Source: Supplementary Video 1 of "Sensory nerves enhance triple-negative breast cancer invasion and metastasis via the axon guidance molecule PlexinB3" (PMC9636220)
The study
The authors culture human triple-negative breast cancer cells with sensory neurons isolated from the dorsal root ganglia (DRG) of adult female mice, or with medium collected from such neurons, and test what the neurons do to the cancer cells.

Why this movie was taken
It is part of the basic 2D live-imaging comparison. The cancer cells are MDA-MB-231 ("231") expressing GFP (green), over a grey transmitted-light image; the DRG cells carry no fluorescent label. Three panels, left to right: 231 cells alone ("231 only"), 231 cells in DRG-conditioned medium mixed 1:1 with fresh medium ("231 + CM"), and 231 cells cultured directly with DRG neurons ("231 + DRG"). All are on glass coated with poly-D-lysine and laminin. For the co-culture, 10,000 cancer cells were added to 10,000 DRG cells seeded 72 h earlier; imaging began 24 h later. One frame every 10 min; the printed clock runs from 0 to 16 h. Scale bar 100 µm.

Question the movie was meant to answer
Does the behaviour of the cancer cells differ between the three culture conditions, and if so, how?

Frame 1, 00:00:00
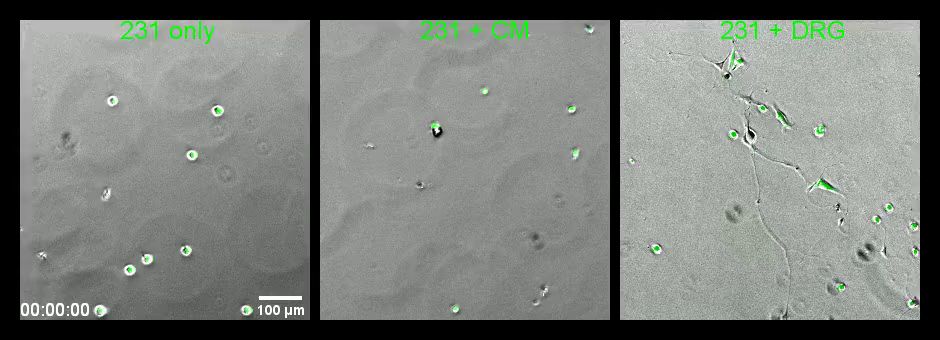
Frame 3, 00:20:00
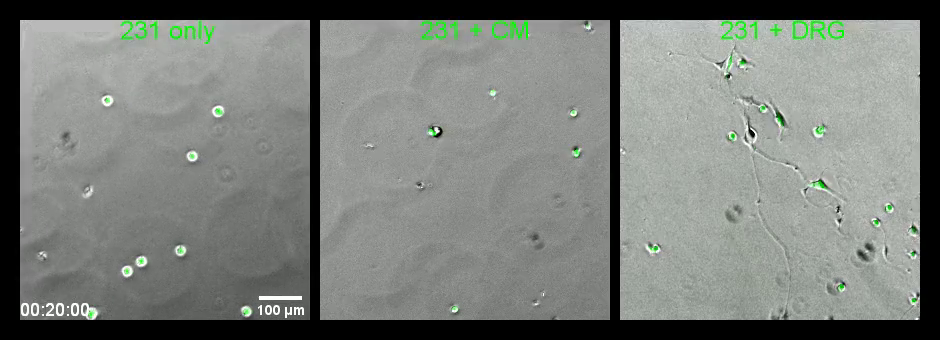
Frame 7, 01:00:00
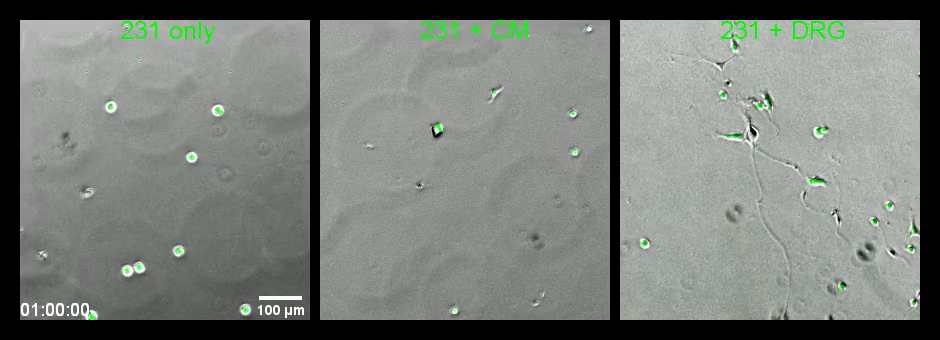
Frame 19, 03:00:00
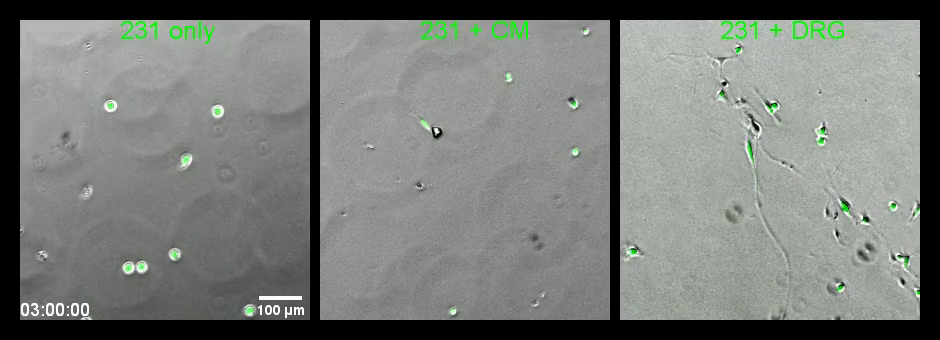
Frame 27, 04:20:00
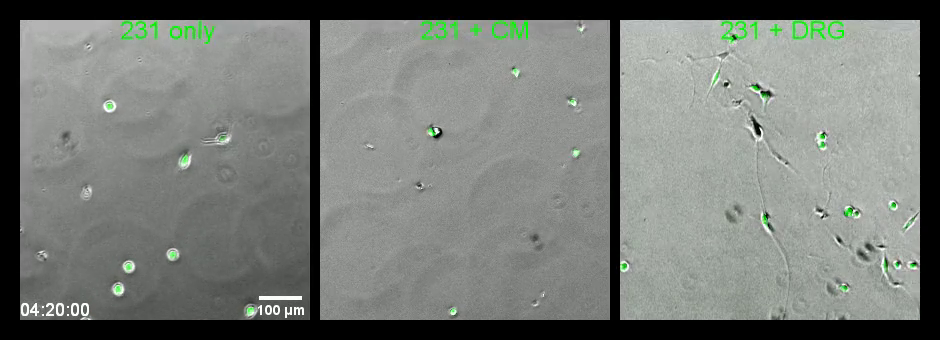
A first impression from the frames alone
A cancer cell appears to pull a neurite taut until the link breaks. The curved branch is drawn straight between soma and cancer cell by 01:40. Around 02:00 the link parts, the neurite falls back slack and shorter, and the cell makes its fastest advance. Simultaneous neurite slackening and cell acceleration is what release of shared tension would look like. This raises the unexplored possibility that cancer cells mechanically prune neurites or carry off axonal membrane. Traction as the cause is inferred; active neurite retraction could also end the contact.

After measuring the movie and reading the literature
Cancer cell parts from a neurite without recoil
In one case, a cancer cell crawling away from a nerve cell's fibre is joined to it by a thin strand that parts within ten minutes, but the fibre had already bent again before the break and showed no clear recoil, so release of the cell's own tail is more likely than a snapped fibre, although whose membrane the strand was could not be tested.

A sensory neuron in the co-culture panel has a short neurite whose free end meets a green breast cancer cell. The first reader saw the neurite drawn straight, the link break, the neurite fall slack and the cell leap ahead. What cannot be tested comes first: the strand has no membrane label, frames are 10 min apart, there is no neuron-only culture, and this is one event.

Parts are real. The neurite straightens, the strand is there at 110 min and gone at 120 min, and the cell advances about 30 µm in that interval.

The order of events does not fit a snapped cable. The neurite is straightest at 80-90 min. At 100-110 min, still attached, it is bent again, as much as after the break (contour/chord 1.023-1.025 before, 1.015-1.023 after). Neither of two beads on it travels toward the cancer cell during straightening. The distal bead creeps 3.7 µm toward the soma across frames 11-13, more than half of it before parting. The stub looks about as long afterwards. A brief recoil that reversed within 10 min would be missed.

The abrupt change is in the cancer cell: its rear moves 36-40 µm, its front 16-20 µm, and the body shortens from 47 to 24-31 µm. That is how a crawling cell looks when its tail lets go. I infer that the strand was mainly tail, at about 60%. A count limits this: 12 of 26 large steps in co-culture are rear-led, but 0 of 11 without neurons. Few cells are elongated there, so the comparison is weak, yet it means I cannot call the snap independent of neurons; it may reflect tight adhesion to neurites.

Why did the neurite straighten? Early on its end also ran to an unlabelled dark cell; that link opens between 40 and 70 min, as straightening begins. A gentle pull by the cancer cell at 70-90 min remains possible. Marked shortening comes hours later with no cancer cell at the tip, and later curvature partly reflects soma movement.

In the second movie, one group of strands linked to three cancer cells shifts about 31 µm beside a neurite and returns when one strand goes; the neurite persists. No neurite break was seen in the panels viewed.

The paper reports migration on and off fibres; its Figs 3 and 5 and Supplementary Figs 2, 3 and 5 show no neurite mechanics. The nearest opened paper describes axons towed by migrating cells. Low interest; a labelled, faster repeat with neuron-only controls would settle it.

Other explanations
1. Cancer cell tensions the neurite until it breaks (first reader), about 15%. For: straightening while the cell moves away; parting coincides with the jump; rear-led jumps only in co-culture (12 of 26 against 0 of 11), as expected if cells adhere tightly to neurites; somaward bead shift of 1.6 px over frames 11-13; recoil of a tether junction in Video 2. Against: bend regained 10-20 min before parting, no added bend at parting, 2 of 2 beads not drawn toward the cell, stub not visibly shorter. If force acted only on the last segment of a substrate-adhered neurite, beads and proximal shape would not report it.

2. Active neurite retraction ends the contact, about 15%. For: sustained retraction later with nothing attached; bead creep starting before parting (frames 11-12). Against: creep is small and a stub remains. Likely correct for the later shortening, whatever parted the strand.

3. Soma movement or neighbours as main cause, about 5%. For: soma shifts about 3 px between frames 12 and 20 as the root bend deepens; another cancer cell lies by the soma. Against: does not explain parting.

4. Drift, focus or splice artefact, under 3%.

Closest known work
Nearest opened: PMC4532915 (Heidemann and Bray 2015): axons are under tension, grow when pulled and are 'towed' by migrating target cells. Same: a migrating cell attached to an axon. Differs: development and experimental pulling, growth rather than parting, no cancer cells. What is left as new: one cancer cell-neurite parting in which the neurite itself did not clearly recoil; a small descriptive addition.
PMC9636220 (source; opened): same movie; migration on and off fibres, not neurite mechanics.
PMC7000531 (opened) and PMC3386941 (opened): cancer cells move along DRG neurites; returned passages mention no pulling (neurite loss in the latter follows radiation).
PMC12238365 (opened): nerve-explant invasion by breast and prostate cells; returned passages say nothing on traction or detachment.
PMC7565476 (opened): axonal actomyosin contractility, background for self-retraction.
PMC3316703 (not opened, abstract opening only): astrocyte contact causes retraction of neuronal processes.
Tail release in crawling cells is general knowledge from memory; my search on it was not run because the allowance was used up.

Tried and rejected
- Stage drift as cause of shape changes: rejected.
- GFP in the strand as proof of cancer-cell origin: inconclusive, colour stored in coarse blocks.
- 'The same snap happens without neurons': tested in a check and came out against it (0 of 11 rear-led, from few elongated cells); my earlier wording that such steps occur in all conditions holds only for step size, not for rear-led shape.
- Long neurite as a straightness control: tracing unreliable with cells on it, not used.
- Root-to-bead sag before frame 8: unstable (SD about 1 px in most frames), so the early comparison uses the whole-segment measure.

